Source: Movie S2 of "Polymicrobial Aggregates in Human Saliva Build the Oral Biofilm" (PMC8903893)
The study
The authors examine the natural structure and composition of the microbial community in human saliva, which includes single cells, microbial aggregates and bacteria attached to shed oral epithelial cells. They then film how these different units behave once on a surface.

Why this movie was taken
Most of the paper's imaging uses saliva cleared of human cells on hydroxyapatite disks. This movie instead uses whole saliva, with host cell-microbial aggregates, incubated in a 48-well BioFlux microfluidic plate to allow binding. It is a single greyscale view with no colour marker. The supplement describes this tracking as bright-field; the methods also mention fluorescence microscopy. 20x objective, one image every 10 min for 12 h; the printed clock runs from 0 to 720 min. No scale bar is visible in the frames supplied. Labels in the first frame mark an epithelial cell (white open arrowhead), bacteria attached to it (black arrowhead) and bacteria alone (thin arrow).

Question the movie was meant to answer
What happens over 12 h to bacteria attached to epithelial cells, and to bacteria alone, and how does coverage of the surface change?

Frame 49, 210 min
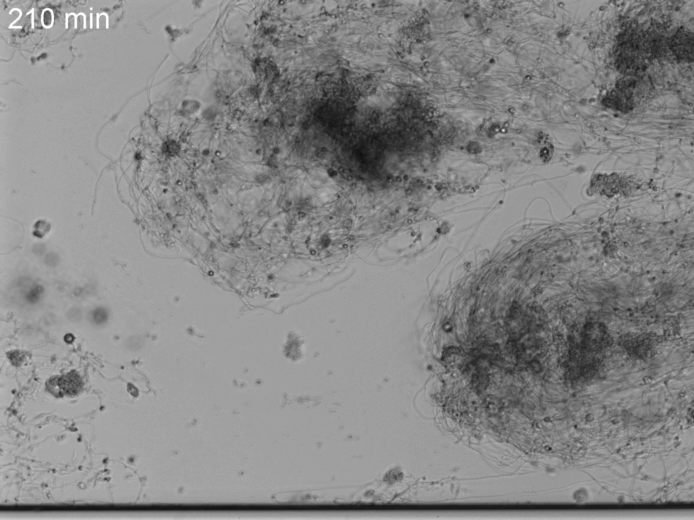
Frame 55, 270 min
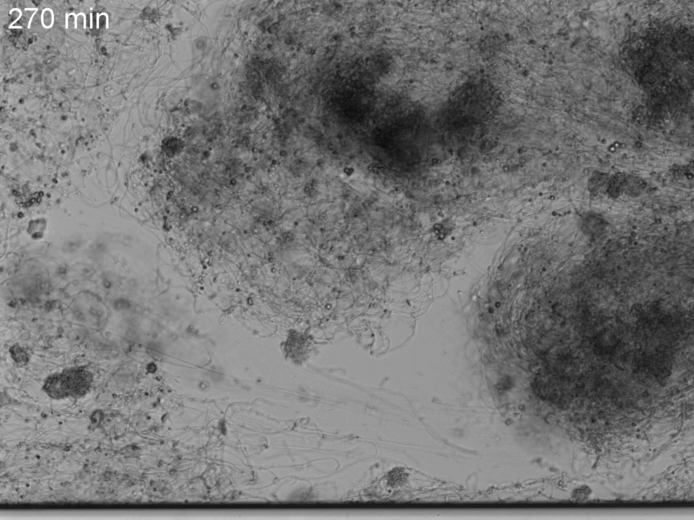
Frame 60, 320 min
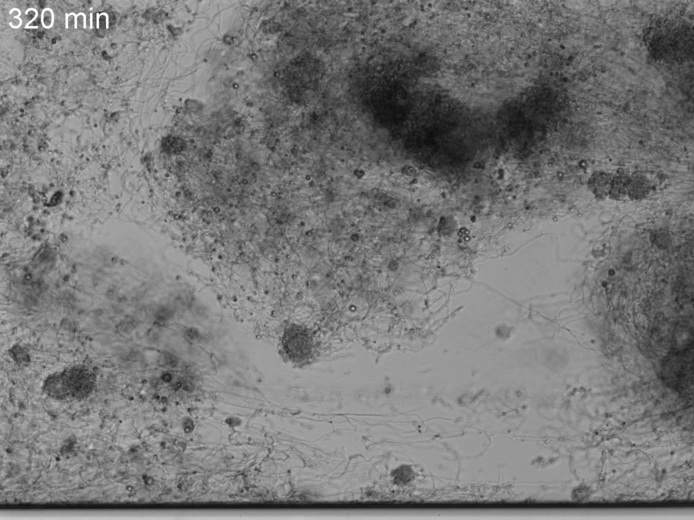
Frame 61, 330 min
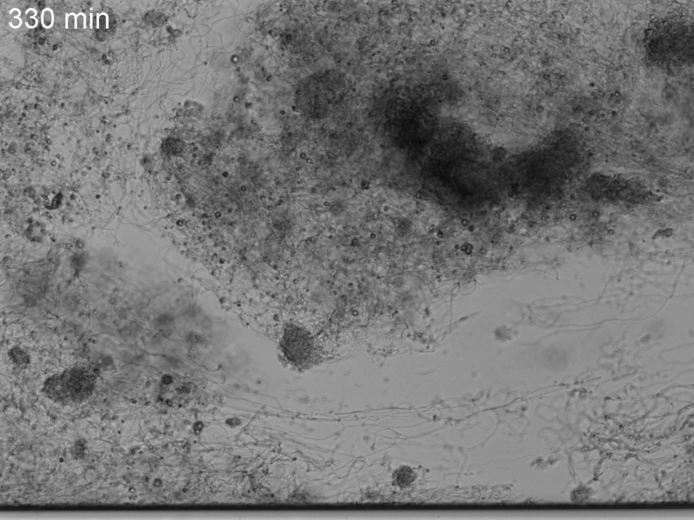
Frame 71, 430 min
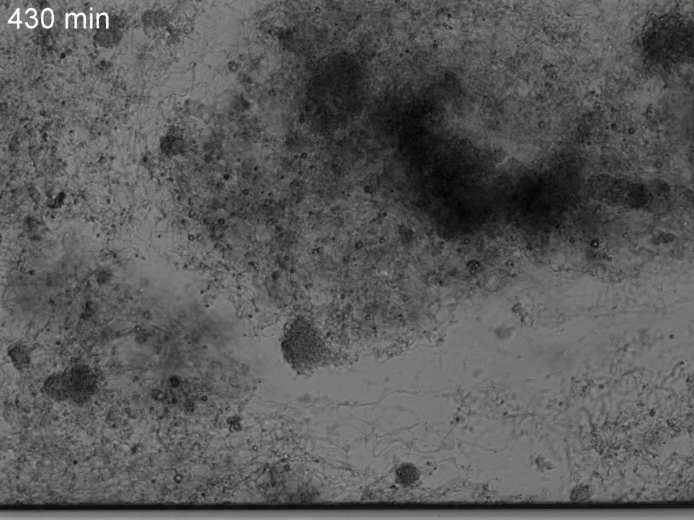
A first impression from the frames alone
The lower mat creeps, slips and leaves as one cohesive body while small colonies stay. Seen: the upstream front holds until about 240 min, slides, pauses, jumps by 320 min and has left the field by 330 min. Looped remnants stay behind and nearby compact colonies do not move. Established: drag rises as a biofilm gets thicker, and biofilms can slough in large pieces. Inference: internal cohesion outgrows floor adhesion. Attachment through a shed host cell may itself be the weak link, because this cell had already shifted and turned in the first 30 min. Host-borne units could then be fast growers that also disperse as large fragments.

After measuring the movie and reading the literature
A host-cell-seeded bacterial mat slips, then washes away
In one channel, one of two large bacterial mats that grew on shed mouth cells held its edge for about four hours, slid downstream and was gone from view by 330 minutes while the other lurched and stayed; why it let go was not tested.

The cause of this event cannot be tested here: there is no flow record, depth image, membrane label, downstream view or large mat without a host cell. What follows is one event in one channel.

The event itself is real. One of the two main host-borne mats, the lower one, keeps its upstream edge near 440 px until 240 min. The edge then moves 23 px in one interval, slows to 4 px, speeds up, jumps 90 px by 320 min and is gone at 330 min. Interior patches move the same way but unevenly. The channel wall and a wall colony hold still, so this is not stage drift. Two wordings need softening. The 'pause' is a slowing. Of four small colonies tracked, all stay in view, but one drifts 20 px. A carpet of looped filaments remains, so part of the failure was inside the mat.

The first reader missed the neighbour. The thick parts of the upper mat lurch at 310-330 min, and later move little in x; one of those matches is weak. This is not a clean field-wide jump and stop. Thin regions hardly moved, the lower-left kept creeping to 360 min, the upper lobe drifted sideways to 380 min, and the upper core had moved 8-22 px per frame much earlier without leaving.

I prefer ordinary drag-driven sloughing. Medium ran at a nominal 0.5 dyne/cm2, in a device whose channels the same laboratory calls 75x350 um and prone to clogging. Two large mats should narrow the lane and raise the force on each. Filaments on the cleared floor lost alignment and a dense body later appeared at the downstream edge, which would fit a lodged mat, but one strip kept its alignment and drag relief fits too. A pressure pulse could explain the last jump.

The host-cell 'weak link' is not established. The early shift spans flow onset. No cell outline is seen on the cleared floor, but the cell was hidden long before, the other host-borne mat stayed, and being host-borne cannot be separated from being large.

The source describes growth only in the passages read. Its supplement screened stacks for cells staying attached, and Fig S6 shows no fall matching this loss. The nearest paper I opened, PMC5173178, already reports buccal-cell clumps flowing away in this device. What remains new is the timing of one mat's stall and slip and its neighbour's lurch: a caution for coverage plots, modest as biology.

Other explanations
1. External flow pulse, bubble or controller change at 310-330 min (about 25%). For: thick parts of both mats lurch in the same 20 min. Against: the lower edge slipped 23 px at 240-250 min, with upper core tiles at only 3.5 px though the upper lobe took 8-10 px steps at 230-250 min, so that slip is not wholly private; thin regions and the wall colony hardly move; no bubble in the sampled frames. A pulse between frames cannot be excluded.
2. Shed host cell as the weak link (about 12% as specific cause). For: the cell shifted and turned by 40 min; no cell outline is recognisable on the vacated floor at 330-360 min. Against: the first shift spans flow onset; 1 of 2 host-borne mats was retained; host-borne and large are confounded. The cell is hidden by 240 min, so its leaving with the mat is not shown.
3. Stage, focus or frame artefact (<2%): fixed wall and wall colony. Dark frame 71 is a separate lighting fault.
4. Active group movement as in Candida-streptococcus assemblages (<3%): motion is downstream; no fungus identified.
5. Internal cohesion exceeding floor adhesion: compatible with the mat leaving largely together, but neither force was measured and the carpet left behind shows partial failure inside the mat.

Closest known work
Nearest, PMC5173178 (opened): saliva biofilms in BioFlux, 0.5 dyn/cm2, 20x, every 10 min for 12 h. It explains a fall in total biofilm in one example by 'clumps of buccal cells, present at inoculation, which are at later flowed away due to the continuous medium flow'; also long chains, thick clumps, channels vulnerable to clogging. Same: device, shear, loss of host-cell clumps. Different: sonicated inoculum. Left as new: the tracked stall-slip-loss of one grown mat and the neighbour's simultaneous lurch (n = 1 event); its movies were not available to check.
PMC8352988 (opened): numerical model of viscoelastic biofilm migrating in shear; detachment left for future work.
PMC9565521 (opened): Candida-streptococcus assemblages moving by hyphae and resisting shear; different driver.
PMC9544383, PMC13669389 (search listings only): models of detachment, erosion and sloughing. Rolling staphylococcal biofilm is a memory lead, not returned by a check.

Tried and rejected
First displacement script printed nothing; rewritten. The ring-like object as a host-cell tracer jumped targets (444 to 472 px) and was discarded. The lower dark lobe stuck at the image border after frame 55. Lower-region tiles after frame 59 read the carpet left behind, not the mat. Transient objects and streaks as a flow meter did not separate before from after 330 min, so that null counts for nothing. Fig S6's 320 min dip as evidence of loss: rejected, frame 60 is brighter. 'Floor-founded colonies are stickier': rejected, confounded with size. 'The whole field stops at 330 min': narrowed, because the lower-left kept moving to 360 min and the upper lobe drifted sideways to 380 min. Literature searches for sloughing and sliding gave general work.

